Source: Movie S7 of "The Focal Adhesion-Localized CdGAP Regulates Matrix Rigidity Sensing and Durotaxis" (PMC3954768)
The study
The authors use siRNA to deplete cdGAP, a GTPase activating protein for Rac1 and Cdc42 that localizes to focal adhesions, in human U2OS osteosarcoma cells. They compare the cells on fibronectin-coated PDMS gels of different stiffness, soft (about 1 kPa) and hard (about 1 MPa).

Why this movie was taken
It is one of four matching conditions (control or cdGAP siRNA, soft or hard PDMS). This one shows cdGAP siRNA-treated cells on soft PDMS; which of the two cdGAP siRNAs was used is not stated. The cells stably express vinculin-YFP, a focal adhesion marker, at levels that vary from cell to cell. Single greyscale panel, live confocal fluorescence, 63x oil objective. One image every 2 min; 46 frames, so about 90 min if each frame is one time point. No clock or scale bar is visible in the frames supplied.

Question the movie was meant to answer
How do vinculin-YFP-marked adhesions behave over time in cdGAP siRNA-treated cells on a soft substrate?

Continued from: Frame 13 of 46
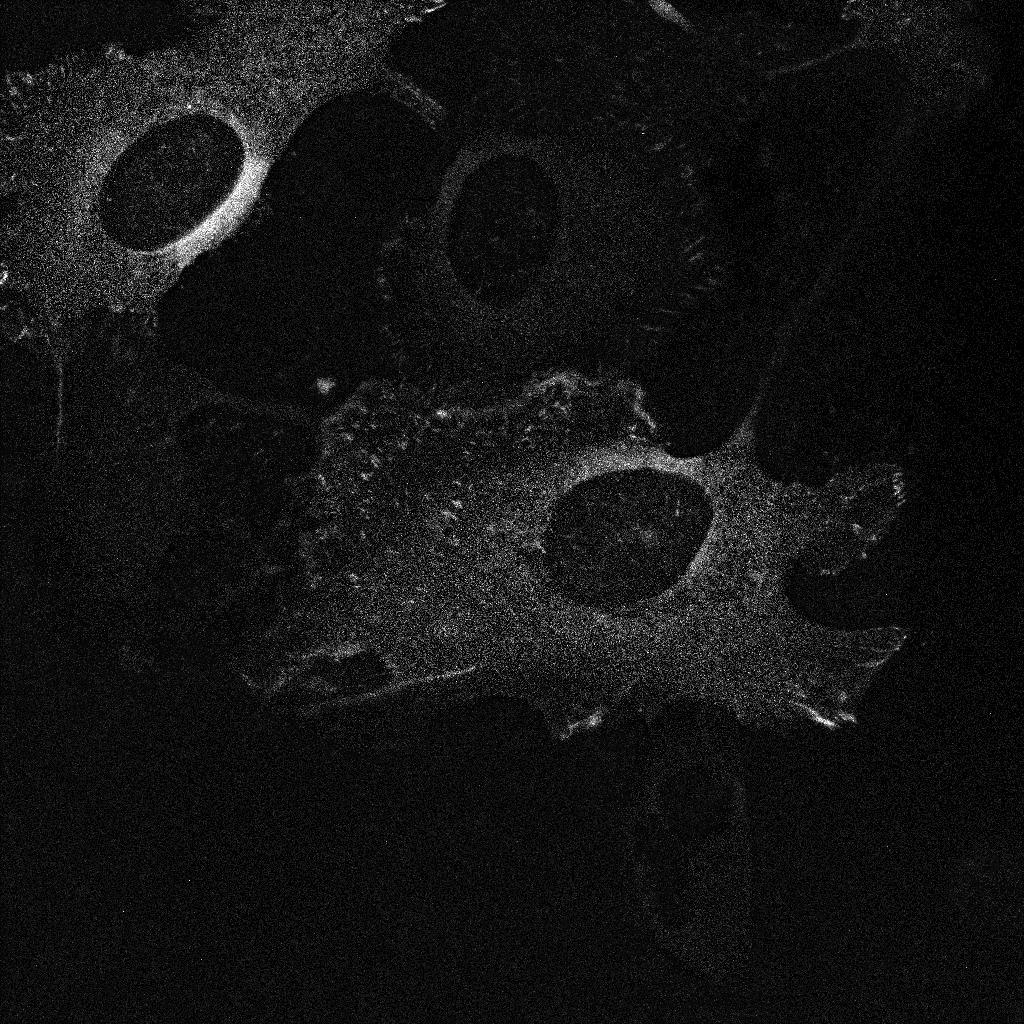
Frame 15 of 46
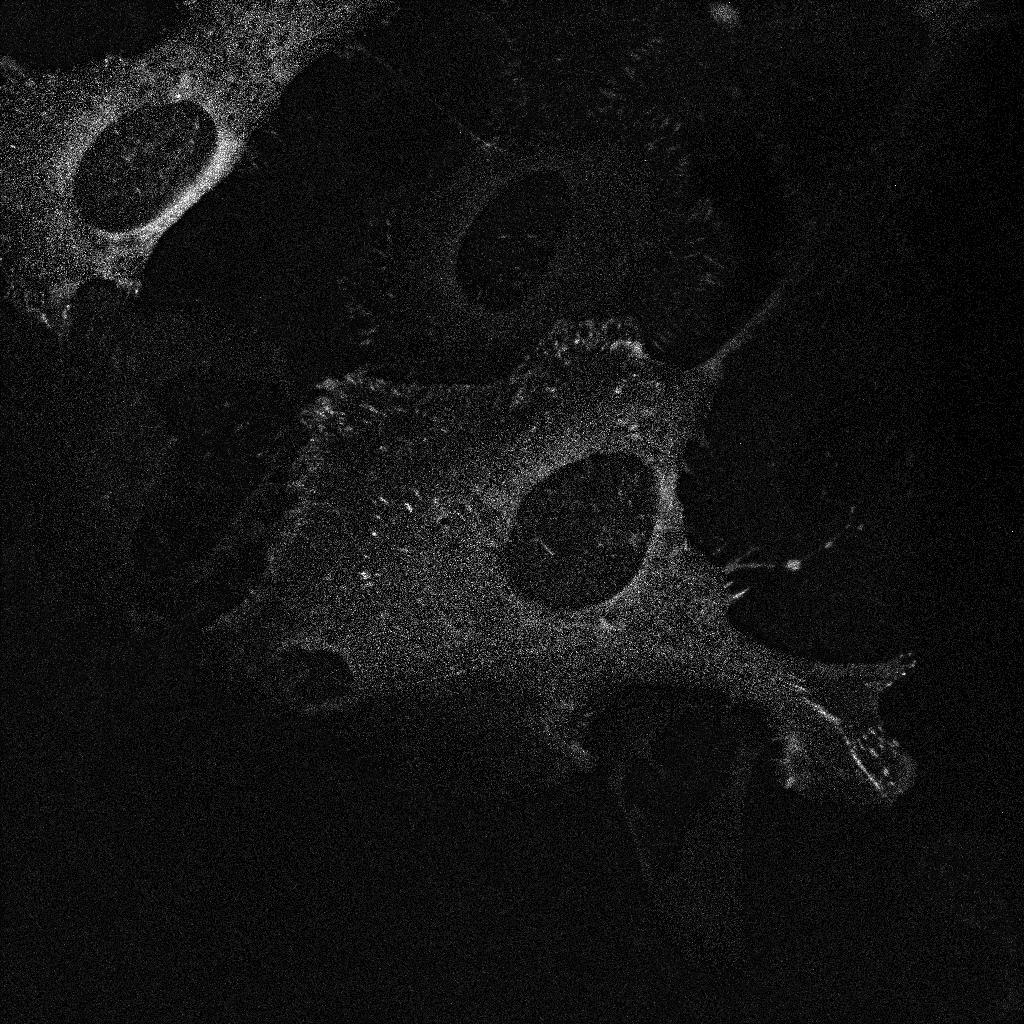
The large cell again swaps one anchorage for another. The lobe beside its nucleus, which carried contacts at its tip, narrows within about 2 min and then collapses, leaving a beaded retraction fibre and short spikes at its base. Its adhesions did not hold against pulling, probably by actomyosin, and the nucleus shifts away as that margin draws in. Meanwhile the nearby bright corner extends outward: its streaks lengthen into a thin line along the protrusion, and small new contacts fill the lamella around them, so adhesion assembly accompanies advance here.

The ruffled front bulges forward mainly in the first 2 min, then largely holds, with short contacts fringing it. The small lobe on the opposite side gains area, then loses its contacts. The long adhesion is now barely visible, consistent with disassembly after unusual persistence, though focus may contribute.

The tailed cell loses its last visible thread and moves its nucleus forward. Fewer contacts show in its lamella, but that front now runs to the edge of the view, so loss cannot be told from departure.

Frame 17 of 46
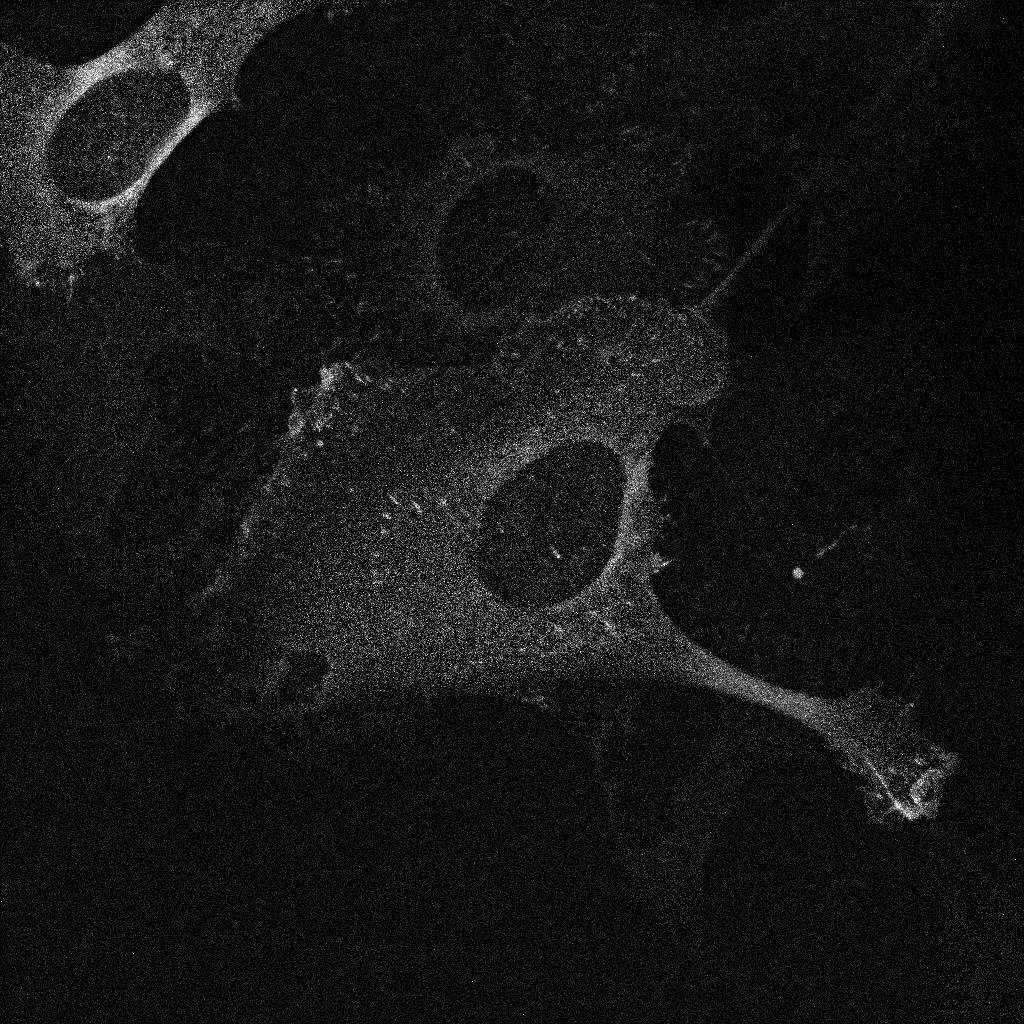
The large cell now separates into an advancing body and a trailing, adhesive arm. Its nucleus shifts away from the arm and the side edges draw in, so the broad arm base narrows to a thick stalk; actomyosin contraction probably drives this. The beaded fibre parts from the cell, leaving a bead on the gel, and the small lobe opposite largely withdraws. Yet the arm's tip pushes outward: its ordered dots give way to a vinculin-rich, folded edge around the surviving streak, so it still protrudes and holds while the cell pulls away.

The ruffled front broadens mainly in the last 2 min, filling around the base of the old fibre, but with small dots rather than strong contacts. The far corner also forms rounded ruffles among its short adhesions. Central contacts barely move as the nucleus advances toward them, and a bright streak stays nearly fixed as the nucleus slides over it, supporting adhesions anchored below.

The tailed cell's nucleus also advances as its inner flank draws in.

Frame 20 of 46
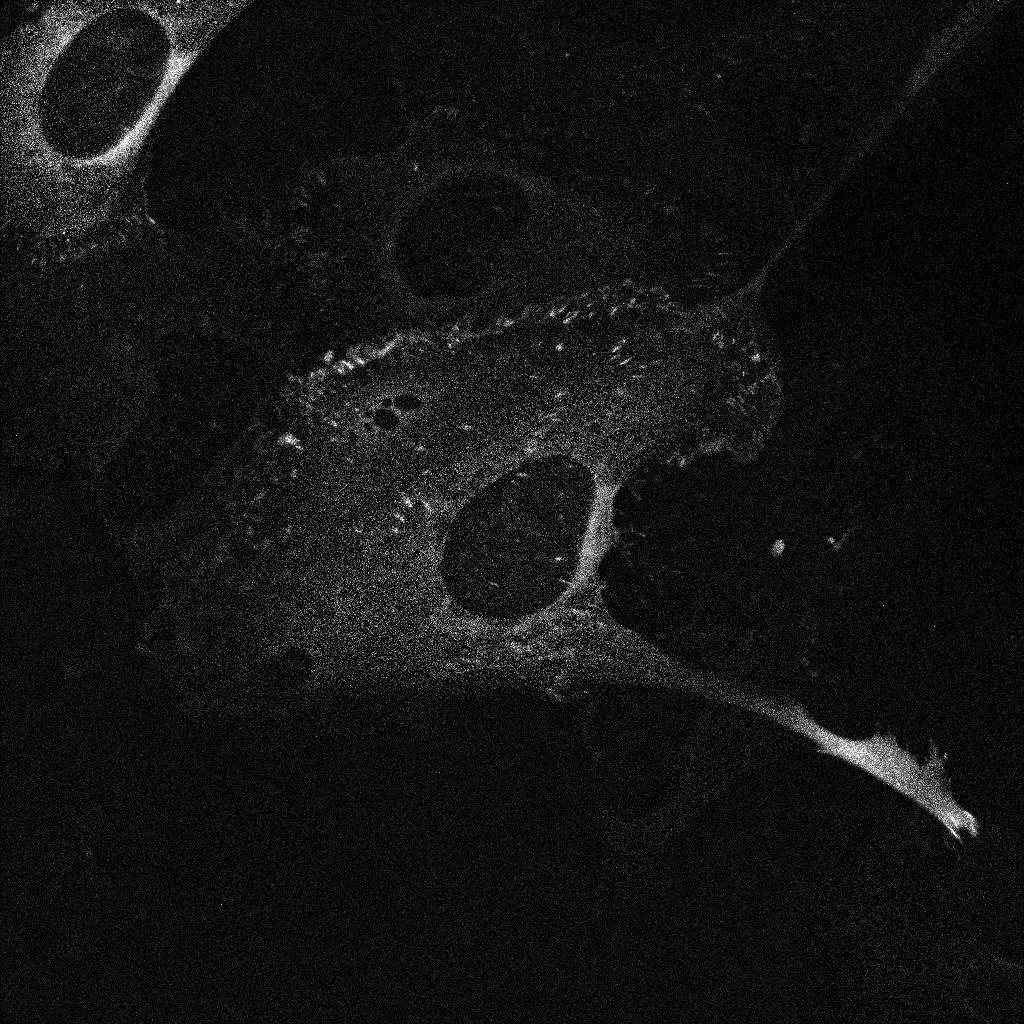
The large cell joins its separate protrusions into one broad front while its arm narrows behind it. The concave edge between the far corner and the ruffled front fills in over about 6 min, and short adhesions line the new margin, more distinct than the dots seen before. The ruffled lobe also widens and gains contacts along its rim. At the corner, ruffles enclose rounded, vinculin-poor spaces that then lie inside the advancing edge. They are probably macropinosomes from closing ruffles, though gaps in the lamella could look similar.

The nucleus follows, while the central contacts and the streak beneath it stay nearly fixed, so the cell moves over them.

In the arm's foot, the long streak goes first, then the spread edge draws in to spikes. The foot brightens diffusely as the stalk thins and dims, probably because cytoplasm collects in a thicker foot. Its tip still reaches slightly farther and has not released.

The tailed cell's nucleus stops drifting toward the side lamella and heads back along its original, body-first course, so its turn was temporary.

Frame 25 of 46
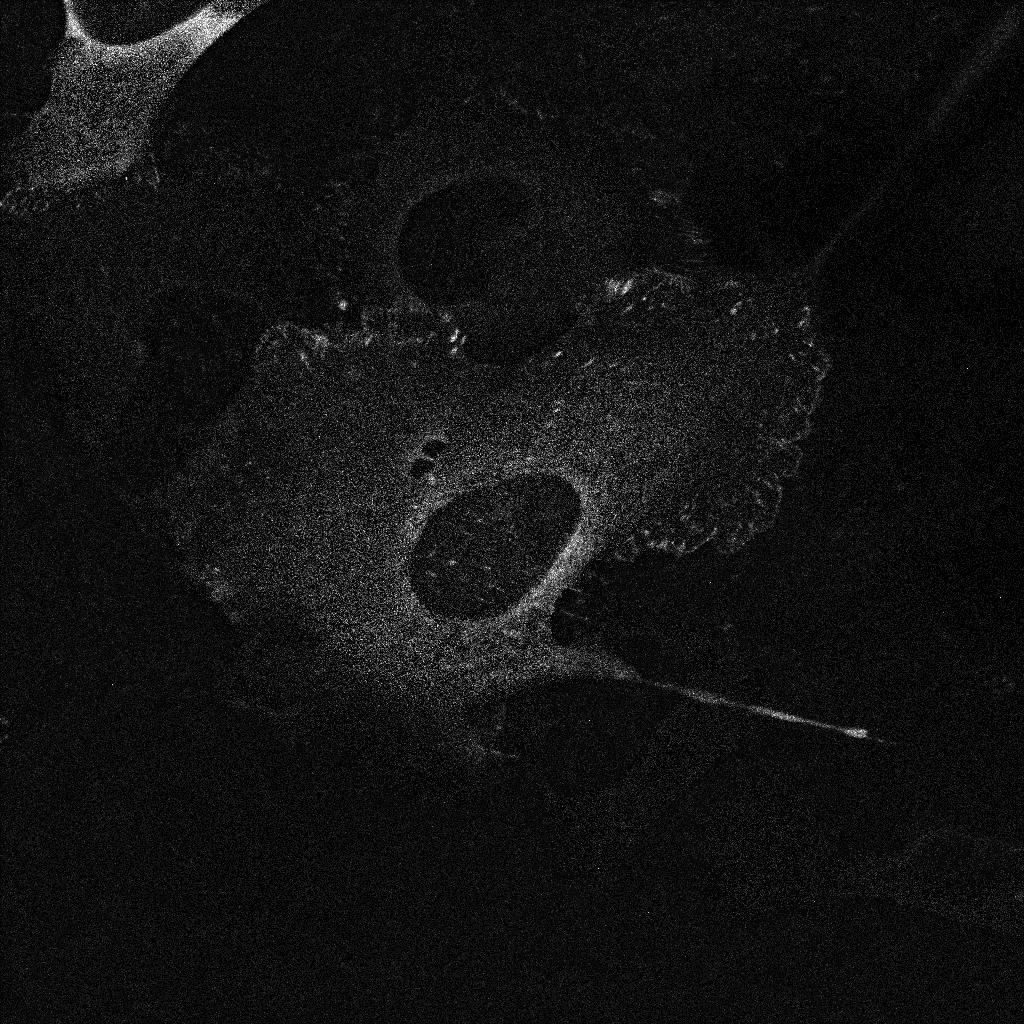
The large cell finally frees its trailing arm. Within about 2 min the foot loses its streaks and spikes and recoils, and cytoplasm gathers into a spindle-shaped swelling. That speed suggests the release of stored tension once the adhesions failed. The swelling then moves toward the body and merges with it over roughly 4 min, leaving a thin strand whose tip shortens only slowly, so a weak hold or viscous drag probably remains.

The opposite front keeps expanding as a scalloped lamella, and short, mostly radial adhesions line its rim clearly only in the last 2 min, so protrusion precedes visible anchorage here. The far corner also advances after a brief ruffle brightens its edge. The contacts ahead of the nucleus, fixed earlier, disassemble, while the outer side flank draws in. The rounded spaces travel inward toward the nucleus, supporting macropinosomes over gaps in the lamella.

The tailed cell's nucleus moves farther away as its outer flank narrows, though short adhesions still fringe its lower margin.

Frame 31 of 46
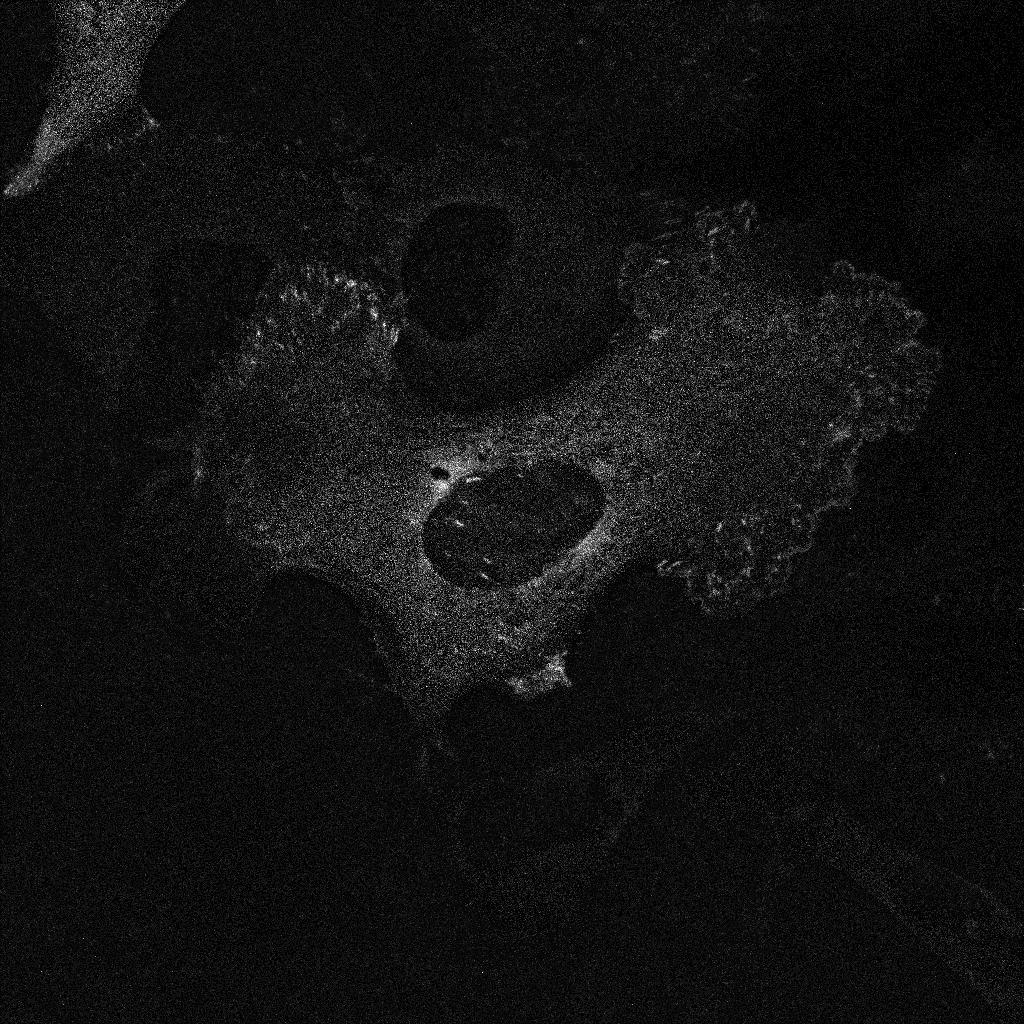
The large cell finishes retracting its old arm and now stretches between two opposing fronts. Its nucleus stops drifting toward the far corner and begins a slow, steady shift toward the scalloped front, so the cell is starting to reverse. The strand recoils most of its length within about 2 min, gathers into a bright stub and is absorbed in the next 4. That favours a weak tip anchor that finally failed over viscous drag. A small ruffle appears near its base, fades and re-forms. The fibre left by the cell's first arm, still joined to the scalloped front at the start, fades from view within about 6 min.

The far corner rounds out and packs short adhesions along its margin, while the scalloped front advances, mainly in the last 6 min, with thin ruffles and few strong contacts. Between them the edge sinks into an arc around the faint neighbour, probably through tension between the two lobes; contact-inhibited protrusion could also contribute. The rear flank draws into concave edges around a tapering new tail.

Streaks sharpen beneath and beside the nucleus, suggesting adhesions assembling there, though focus may contribute. One rounded space shrinks near the nucleus, as a maturing macropinosome would.

The tailed cell loses the adhesions fringing its lower margin, and that end narrows to a pointed tail as the nucleus leaves view.

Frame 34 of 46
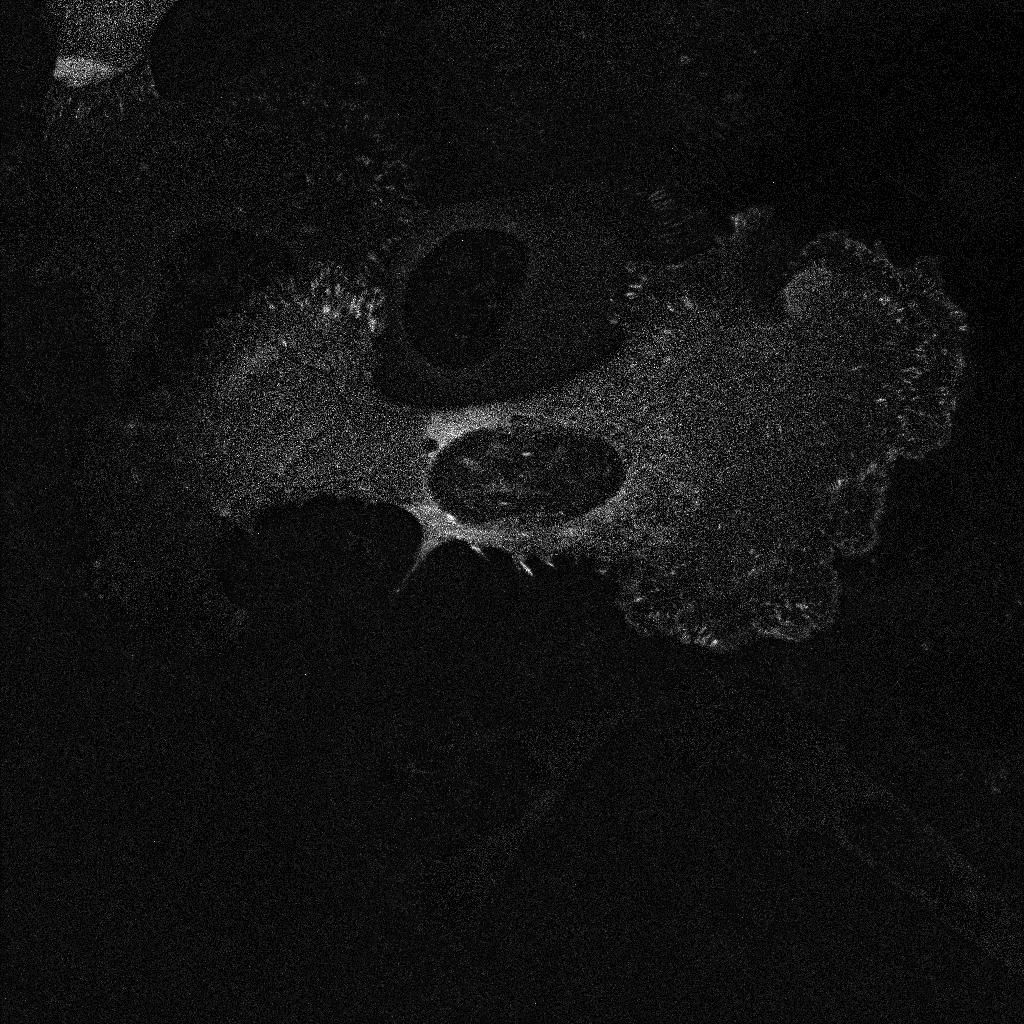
The large cell collapses its rear and throws its effort into the front opposite its far corner. The tapering tail and the ruffled stub are pulled up to the nucleus, most of the distance within about 4 min, leaving a thin retraction fibre and a few sharp streaks on a taut rim. These streaks become clear as the edge arrives, so probably tension recruits vinculin into the last contacts resisting actomyosin. The nucleus shifts and turns its long axis in line with the two lobes, while one streak stays nearly fixed until the nuclear edge reaches it, again supporting adhesions beneath.

The front widens, and small contacts now dot the area behind its ruffled rim, consistent with assembly following protrusion. A side lobe draws in, leaving a small anchored tip, and the far corner loses its outer flank but keeps its packed adhesions.

The tailed cell's pointed end recoils into a blunt, vinculin-rich edge fringed by fine streaks, probably retraction fibres or residual adhesions.

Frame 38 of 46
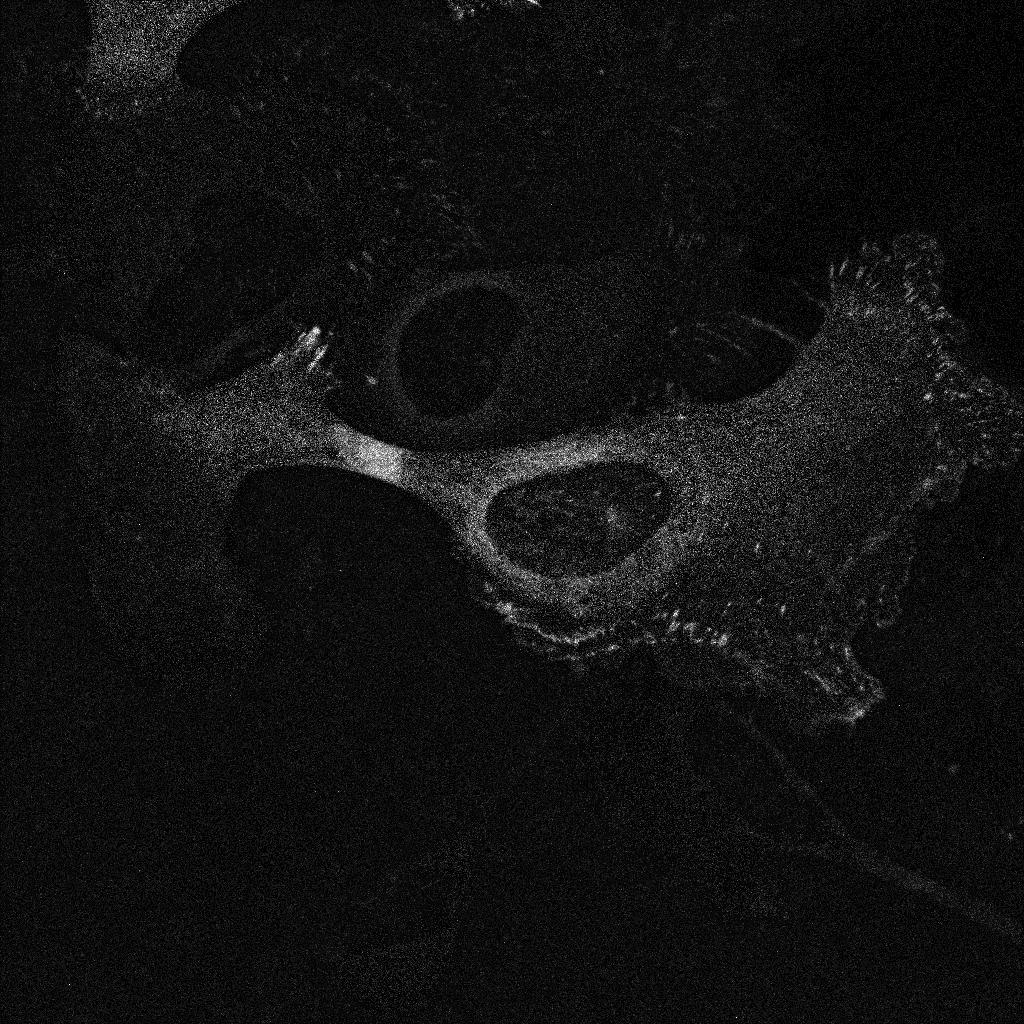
The large cell commits to its broad front, dragging its nucleus out of a narrowing waist that becomes a stalk to the far corner. In the first 4 min the nucleus narrows and then turns wedge-shaped, with long streaks converging on its tight end; it rounds up as it clears the waist and they vanish. These are probably envelope folds from squeezing, unlike the short streaks that remain, which fit adhesions beneath it.

The rear-rim streaks fail within 2 min. Lamella then spreads back along that flank, ending in folded, vinculin-rich ruffles and short contacts, so a retracting margin becomes protrusive. The front pushes on in separate lobes with adhesions at their tips, while its edge beside the faint neighbour loses contacts and draws into an arc.

The far corner's many adhesions give way to a few bright streaks as it narrows, probably those now carrying load. A bright swelling gathers in the stalk, probably thickened cytoplasm; the probable macropinosome left there is no longer distinct.

